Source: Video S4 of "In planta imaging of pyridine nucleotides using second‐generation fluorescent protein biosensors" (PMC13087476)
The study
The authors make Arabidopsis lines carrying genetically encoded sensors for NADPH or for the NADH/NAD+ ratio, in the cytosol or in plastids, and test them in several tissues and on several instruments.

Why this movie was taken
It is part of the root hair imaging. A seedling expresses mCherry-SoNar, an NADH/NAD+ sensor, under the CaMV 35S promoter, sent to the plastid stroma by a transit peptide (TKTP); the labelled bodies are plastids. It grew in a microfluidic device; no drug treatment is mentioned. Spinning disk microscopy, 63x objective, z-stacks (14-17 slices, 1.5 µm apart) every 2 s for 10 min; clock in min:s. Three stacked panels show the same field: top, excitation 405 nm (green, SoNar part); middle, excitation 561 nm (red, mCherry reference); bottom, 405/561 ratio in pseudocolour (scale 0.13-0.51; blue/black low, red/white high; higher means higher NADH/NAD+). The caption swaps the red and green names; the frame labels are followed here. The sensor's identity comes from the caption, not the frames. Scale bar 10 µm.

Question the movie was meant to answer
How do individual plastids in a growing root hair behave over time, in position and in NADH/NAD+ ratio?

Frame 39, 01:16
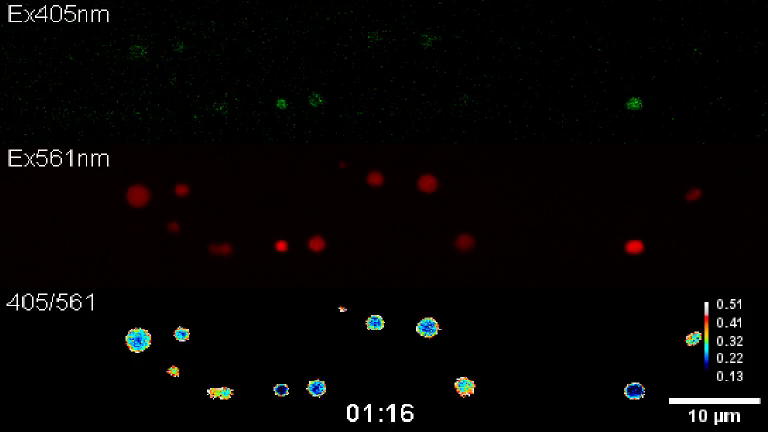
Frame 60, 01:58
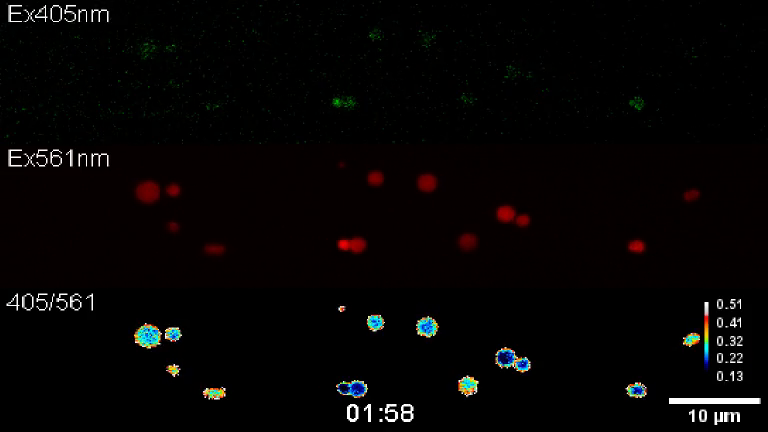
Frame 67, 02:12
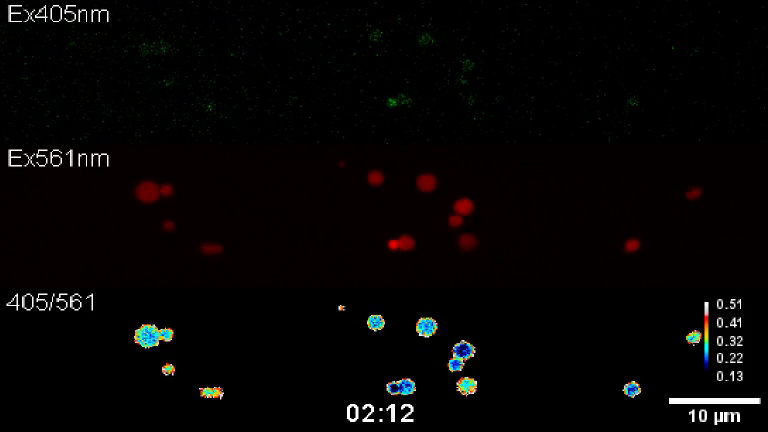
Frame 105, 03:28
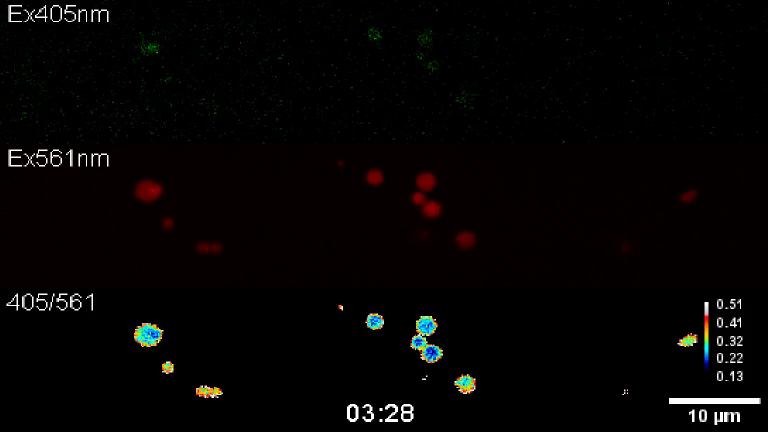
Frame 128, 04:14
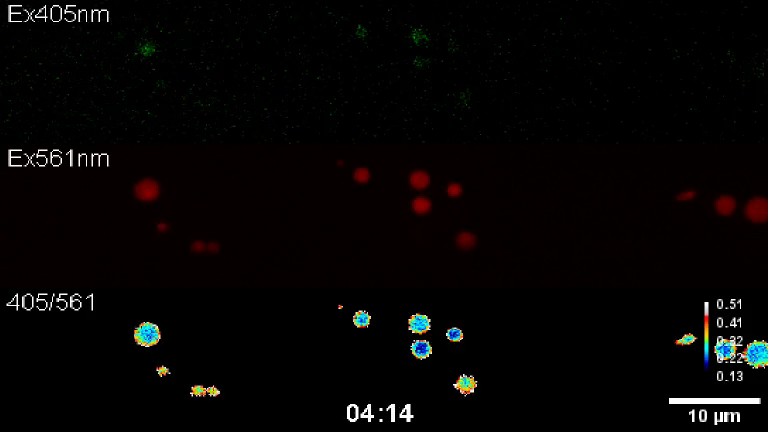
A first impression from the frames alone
Two plastid groups about 25 µm apart fade out over the same interval while plastids between and beside them stay visible. Seen: the brightest plastid and the joined pair dim together from about 02:00-02:34, are faint at 02:50, are specks by 03:28 and are gone by about 03:42. The lower plastid between them stays visible. My notes read this as leaving the imaged depth, but 14-17 slices at 1.5 µm span roughly 20-24 µm, which is usually more than the width of an Arabidopsis root hair. If the movie is a full projection, a plastid inside the hair should be hard to lose, and a simple tilt should not spare the one in between. Possible causes are a display of only some slices, the hair sitting at the edge of the stack, coordinated sinking of one cytoplasmic layer, or real loss of stromal mCherry signal. Similar fading recurs after 07:42.

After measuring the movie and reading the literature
Root-hair plastids fade, probably by changing depth
Two groups of plastids 25 µm apart in one root hair really do fade over about two minutes while their neighbours stay bright, and the pattern fits plastids slipping out of a shallow imaged depth better than loss of their sensor, though the raw depth data are needed to prove it.

Plastids in a root hair ride cytoplasmic streaming within a cell only about 10 µm across, so they can move towards or away from the objective as well as along the hair. Did the vanished plastids lose their sensor or leave the imaged depth? Raw z-stacks would decide and are unavailable, so the answer below is inference.

The fade is real: 2 of 2 named groups, in one hair. The once-brightest plastid falls from about 37,000 flux units to about 100 by frame 118; the joined pair, 23-25 µm away, falls to a tenth by frame 114. All 7 tracked neighbours stay within about 12%, and the plastid between changes by 1%. 'Same interval' needs softening: the half-times are 28 s apart.

Leaving the imaged depth fits best. A large plastid elsewhere in this movie drops from peak 87 to 18 in 8 s and brightens again minutes later; this is one body, followed by eye in a crowd. Both fading groups shrink in half-maximum area while two references hold steady, although unequal fading within the pair and clipping of dim edges could contribute. The two distant groups flicker together while fading (r = 0.55; still 0.47 while bright), and one upper plastid flickers oppositely to the bright one in two separate windows. A small focus jitter acting on bodies at different depths would do this and would let a plastid between them be spared.

Several results speak against it or weaken it. Edge sharpness barely changes, so defocus is not clearly seen. Only 1 of 7 neighbours shows the opposite flicker, and the correlation depends on excluding the last near-zero frame. Before the fade, bright and the pair's members hardly co-flicker. The Methods state enough slices to span the hair, so a centred full projection should have kept these plastids. The passages and protocol read name no projection.

Whether the hair drifted or cytoplasm sank is untested. Both fades begin around the passage of a streaming pair, but two events cannot establish cause.

One body in the iNAP1 root-hair movie dims partially to a blur; no paired fade was found elsewhere, though only that movie was measured. The paper does not report the fade, and Figure 5F appears to start after it. Nearest published practice displays single slices of root-hair z-series. The result is a caution that track endings and ratios of faint plastids in this movie may partly reflect depth. It is not evidence for new biology.

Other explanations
Real loss of stromal mCherry: about 10%. For: fade to near zero nearly in place, sharpness hardly changed. Against: near-equal rates in two distant groups, one reversible fade elsewhere, shared flicker.
Photobleaching: about 3%. For: the faders were brightest. Against: flux rose first (frames 1-45), neighbours nearly steady.
Codec or display scaling: about 3% as cause of the fade (it may contribute to apparent shrinkage). Against: neighbours and background constant.
Other or unresolved: the remainder.
Within the depth explanation, not resolved: (a) small focus or hair drift, favoured by shared flicker and by one upper plastid brightening 12%; against it, 6 of 7 neighbours show no opposite flicker; (b) sinking or displacement of local cytoplasm, favoured by the 28 s stagger and by the pair moving laterally as it starts to fade. A streaming pair is near bright at frames 51-53 and reaches the cluster at frames 67-69: 2 of 2 fades begin around a passage, too few to infer cause.
Elongation of fast plastids was inconclusive about projection type: predicted shear is only a few percent.

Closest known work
Nearest opened: PMC4731515 (keyword passages), spinning-disc imaging of endosomes in root hairs with z-series, shown either as projections or as one selected z-frame. Same: time-lapse of organelles in root hairs where one slice may be displayed. Differs: endosomes, no paired fading.
PMC3953408 (keyword passages): mitochondria turning on circular actin bundles in root hairs, time series mostly single optical slices. Differs: mitochondria, no fading.
PMC9763403 (opened, no keyword match): pollen sensors.
PMC13087476: source, movement and ratio only. Ovečka 2010 (cited by source) not opened.
Left as new: only the description of two staggered fades in one hair, probably a depth effect.

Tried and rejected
Rejected: whole-field dimming, bleaching, repeated frames; exact simultaneity (28 s stagger). Inconclusive: smear test; edge sharpness (slightly lower at most); sharpness and area of the large central plastid, because neighbours merge with it. Window dependence: bright against upper-left is r = -0.54 to -0.58 up to frame 108, -0.42 and -0.43 up to frames 112 and 117, and -0.13 if frame 118, near zero flux, is included. Reddening in the ratio panel was not taken as redox: in the display panels green/red of bright falls (0.375 to about 0.07, clipped), so ratios of faint bodies are unreliable. One script stopped after printing most values and was rerun.

